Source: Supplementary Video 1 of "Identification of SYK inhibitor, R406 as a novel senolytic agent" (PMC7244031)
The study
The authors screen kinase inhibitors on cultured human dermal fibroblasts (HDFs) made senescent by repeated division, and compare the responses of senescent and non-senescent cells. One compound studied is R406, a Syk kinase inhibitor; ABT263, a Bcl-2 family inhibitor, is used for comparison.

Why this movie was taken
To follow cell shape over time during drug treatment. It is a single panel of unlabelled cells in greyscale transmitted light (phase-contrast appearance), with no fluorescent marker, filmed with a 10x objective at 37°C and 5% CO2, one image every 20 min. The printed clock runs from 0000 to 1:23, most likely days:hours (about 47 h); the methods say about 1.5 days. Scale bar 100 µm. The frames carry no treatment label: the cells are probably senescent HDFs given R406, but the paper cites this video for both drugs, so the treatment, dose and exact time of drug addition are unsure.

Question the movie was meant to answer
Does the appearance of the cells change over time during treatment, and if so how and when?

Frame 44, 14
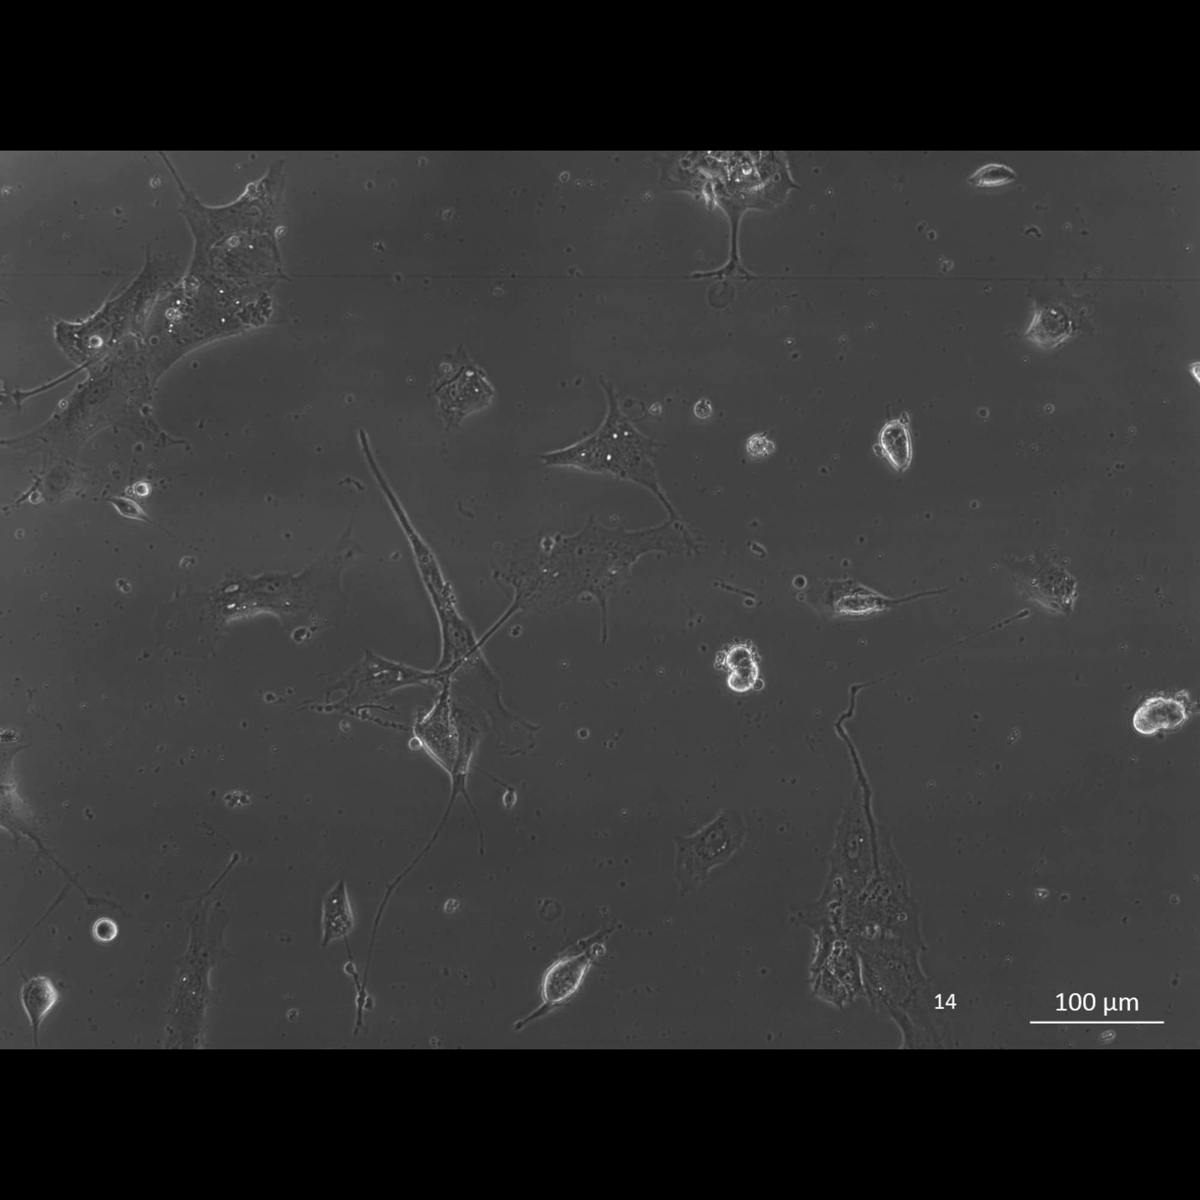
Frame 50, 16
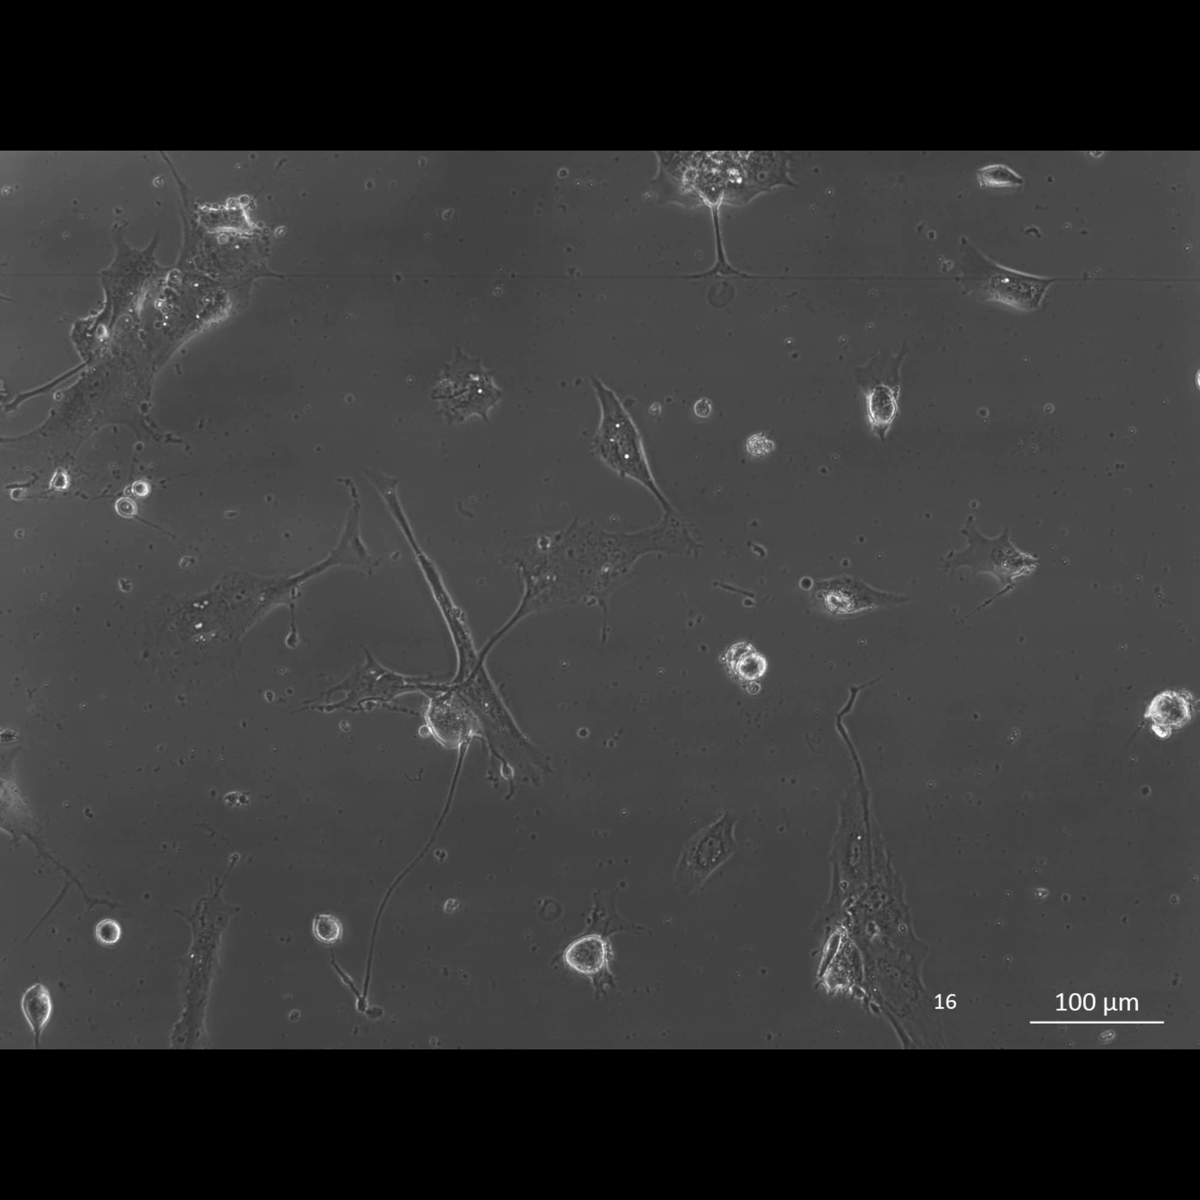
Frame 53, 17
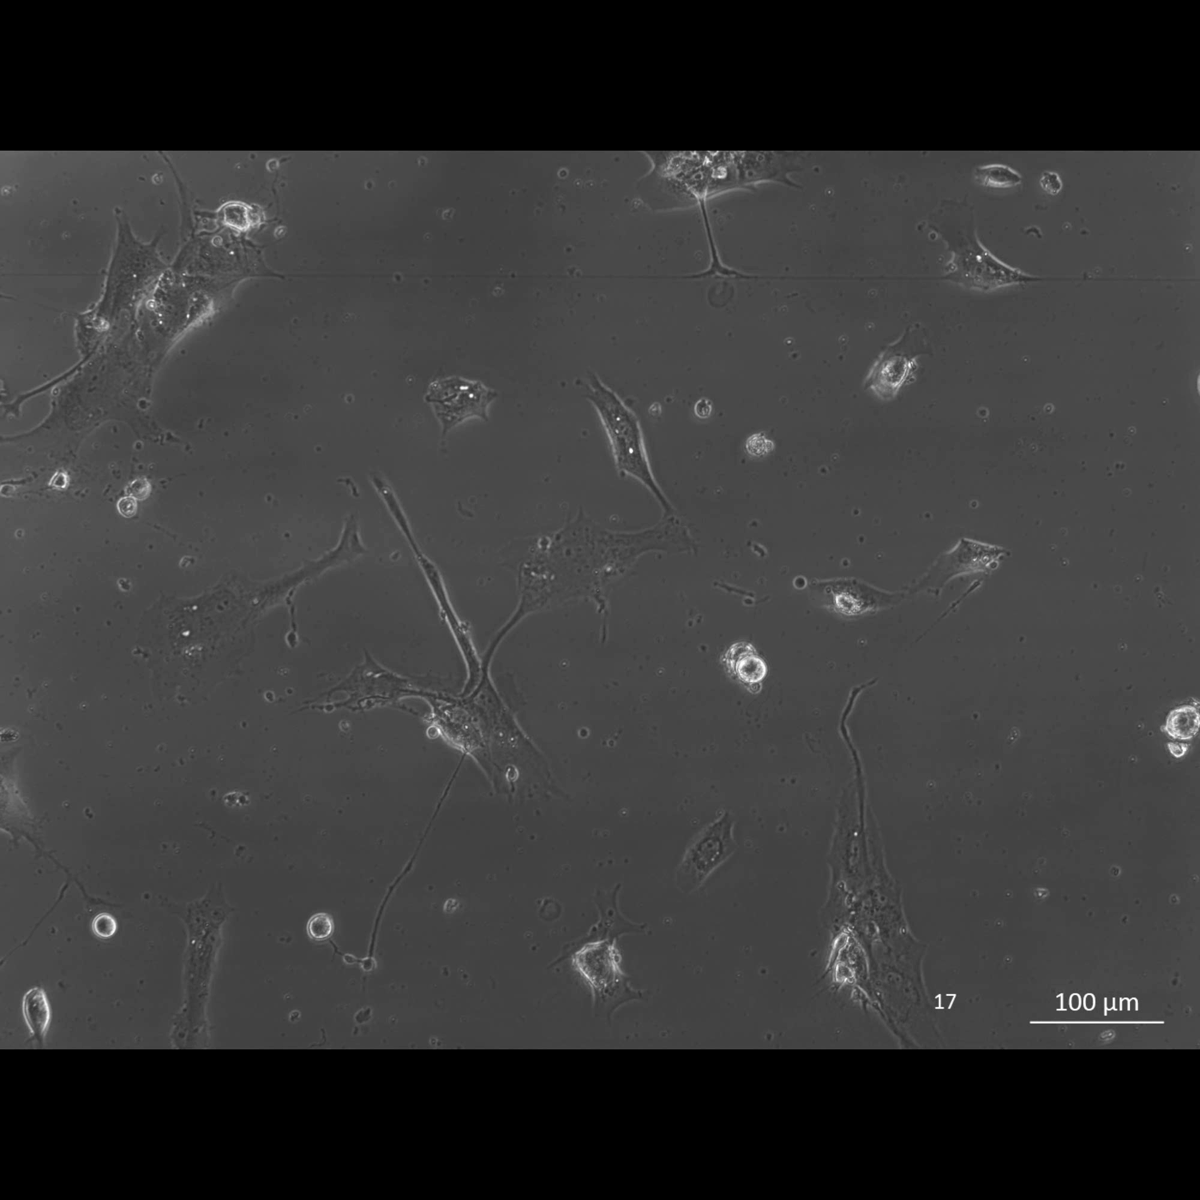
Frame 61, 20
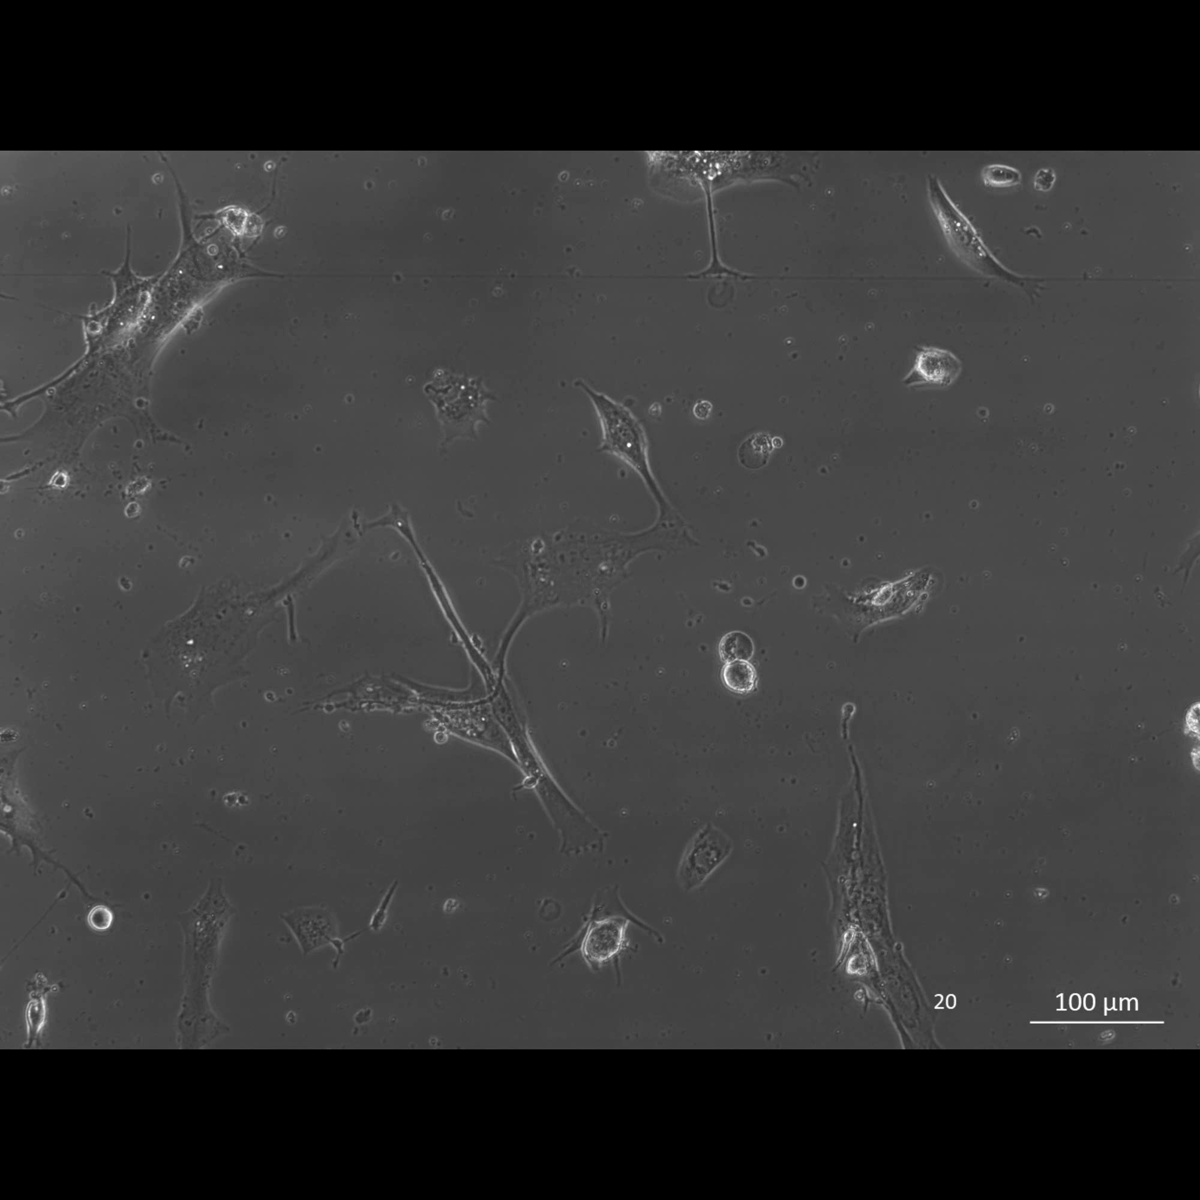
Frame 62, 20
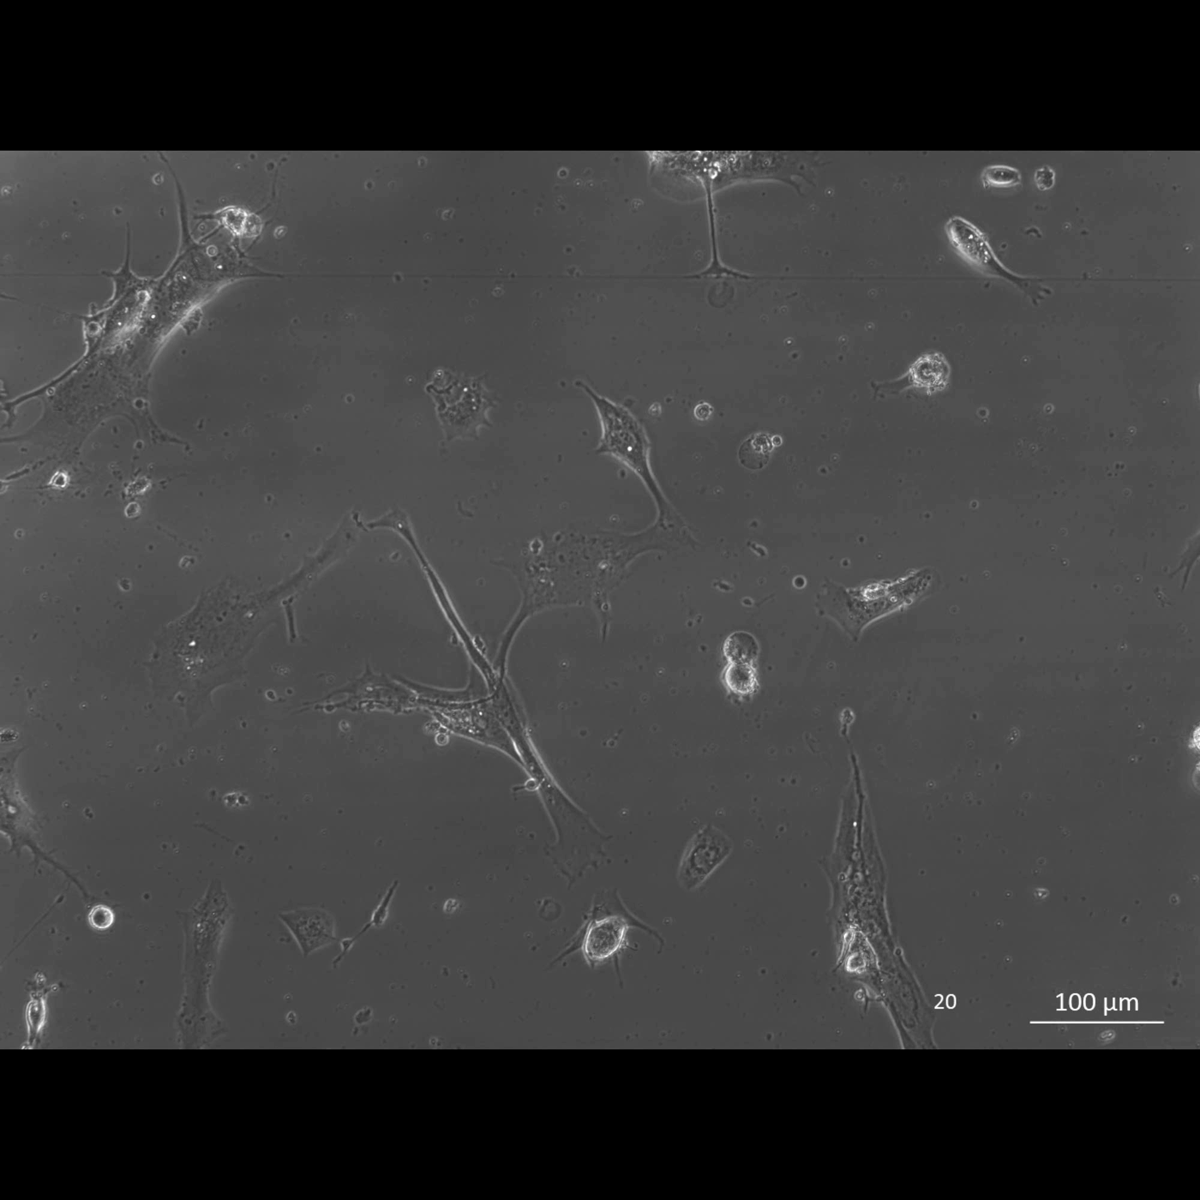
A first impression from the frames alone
Three failing bodies show a similar delay, about 6 h, between collapse and abrupt loss of refractility or ballooning. Seen: the small body blebs at about clock 13 and balloons at about 19. The oblong cell contracts at about 1:01 and dims at about 1:07-1:08. The field-edge lobe collapses at about 1:11 and dims between 1:16 and 1:17. Each holds its contracted shape for hours, then changes within about 20-40 min. Known: secondary necrosis can follow apoptosis after hours. Inference: a fixed programme may run between cortical collapse and membrane failure, even though the collapses start many hours apart. That would separate doomed from reversible rounding, since other cells round for longer and recover. Only three bodies, picked after the fact, so the match may be chance.

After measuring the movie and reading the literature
Dying cells stay intact hours, then fade
In three films of cultured human skin cells, 18 of 21 collapsed bodies that we followed kept a bright contracted shape for about 4 to 9 hours and then abruptly swelled or faded, while 3 had not done so after 10 to 12 hours, so the delay is not a fixed 6 hours.

No film here carries a dye, a caspase reporter or a treatment label, so what follows is about shape and timing; the cause is inferred.

Some cells in this film fail in two visible steps. First the cell contracts and blebs, usually within one to three frames. It then sits as a bright, sharply edged body for hours. Finally it loses its brightness within 20-40 minutes, in some cases pushing out a large pale balloon.

All three bodies the reader named do this. The small body blebs at frame 41 and balloons at 59. The oblong cell collapses at 75 and fades at 95-96. The lobe collapses at 106 and fades at 124. The lags are 6.0, about 6.8 and 6.0 h. Signal traces show the same steps, and neither drift nor the film's brightness jumps explains them.

The stronger claim, a shared 6 h delay, does not hold up. Two more bodies in the same film take 5.3 and 8.7 h, and the bright ring beside the lobe is still intact 12 h after contracting. Only 2 of 10 triples from the five measured bodies match as closely as the reader's.

The paper's two other films show the same sequence: 10 of 11 bodies in s004, median 4.2 h, and 3 of 4 in s005, at 5.0-5.3 h. Over all three films, 18 of 21 bodies faded after 3.7-8.7 h and 3 had not after 9.7-12 h. Main and s004 differ at p=0.04, or 0.054 with the unfinished bodies. That is a hint only: the comparison came after the fact, each film is one field, and three s004 bodies collapse at the same frame and may not be independent. Short lags may have been missed.

The best explanation is apoptosis followed by secondary necrosis. The paper's caspase cleavage and annexin/PI data support apoptosis in the population, although cleaved PARP-1 did not change. Blebbing followed by ballooning is the published appearance. Gasdermin E is one known regulator of that interval, though its role is disputed in some cells.

The reader's idea that this sequence separates doomed from reversible rounding is untested. Some rounded cells respread, and half of the central ball respread while the other half ballooned.

In what I read, the paper reports when shrinkage begins but no lag or lysis step. This is an ordinary death sequence with a variable delay. A dye-based, blinded repeat with labelled treatments would test whether the drug changes it.

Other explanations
1. A fixed 6 h death programme (about 3%). For: the three named bodies at 6.0-6.8 h; seven of ten s004 lags at 11-14 frames. Against: 16- and 26-frame lags and one body bright at 36 frames in the same movie; s004 median 4.2 h.
2. A lag whose length depends on treatment or culture condition (about 20%, compatible with the best explanation). For: main (n=5) versus s004 (n=10), Mann-Whitney p=0.04. Against: p=0.054 with one censored body per movie included; post hoc; one field each; treatments unknown. Three of the ten s004 bodies collapse at the same frame, 55, and dim at 66-67, so they may not be independent.
3. A memoryless loss process with the match by chance (about 15%). For: small n, hand picking. Against: no measured lag is below 11 frames. That floor is weak, because the detector required 7-9 frames or more and candidates in the other movies came from spaced stills.
4. Reversible rounding, division, drift or focus (under 3% for the named bodies). Division and respreading occur, but the named bodies do not respread afterwards and background debris is unchanged.
5. Neighbours pulling on or engulfing remnants, or a field-wide disturbance, set the time of some events (about 15% for some). For: the shared frame-55 collapses in s004; one s004 cell dims while moved by a neighbour; the top-left cell dims one frame after its neighbour collapses. Against: the isolated small body ballooned with no cell touching it.

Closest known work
Nearest opened: PMC5216131 (passages). Apoptotic macrophages bleb and then balloon in time-lapse, and caspase-3 cleavage of DFNA5/GSDME drives it. Same two-step shape; different cells and triggers, and no lag distribution in the passages read. What is left as new is only the set of lags in these fibroblast films.
PMC8720079 (passages opened): loss of GSDME lengthens the sublytic interval before dye entry in L929 cells. Same idea of a tunable interval; dye-based, not timed from collapse in fibroblasts.
PMC6288192 (passages opened): argues GSDME does not set secondary necrosis in Jurkat and THP-1 cells and lists fibroblasts among cells that bleb without early lysis.
PMC6994697 and PMC9047449 (search results only, a check, not opened): label-free single-cell dynamics of apoptosis and lytic death; they may already hold similar intervals.
PMC9440251 (search result only): nintedanib senolysis in dermal fibroblasts.

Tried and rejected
An automatic detector of bright-area rises and falls returned mostly moving or reversibly rounding cells, so intervals were read by eye from frame-by-frame strips and are neither blind nor exhaustive. One detector run printed nothing. The right-edge fragment, the s005 division, clumps that left the field and debris piles were excluded. One s005 lag (collapse about 107) is in a crowded spot and less certain. One s004 body took about three frames to contract, so its lag is 23-26 frames. No clear link between lag and collapse time was found (rho -0.33, p=0.18, n=18), but this does not show independence. The exponential-shape P values in a check (0.009; 2.5e-5), which would favour a non-random lag, are not relied on because short lags were under-sampled.

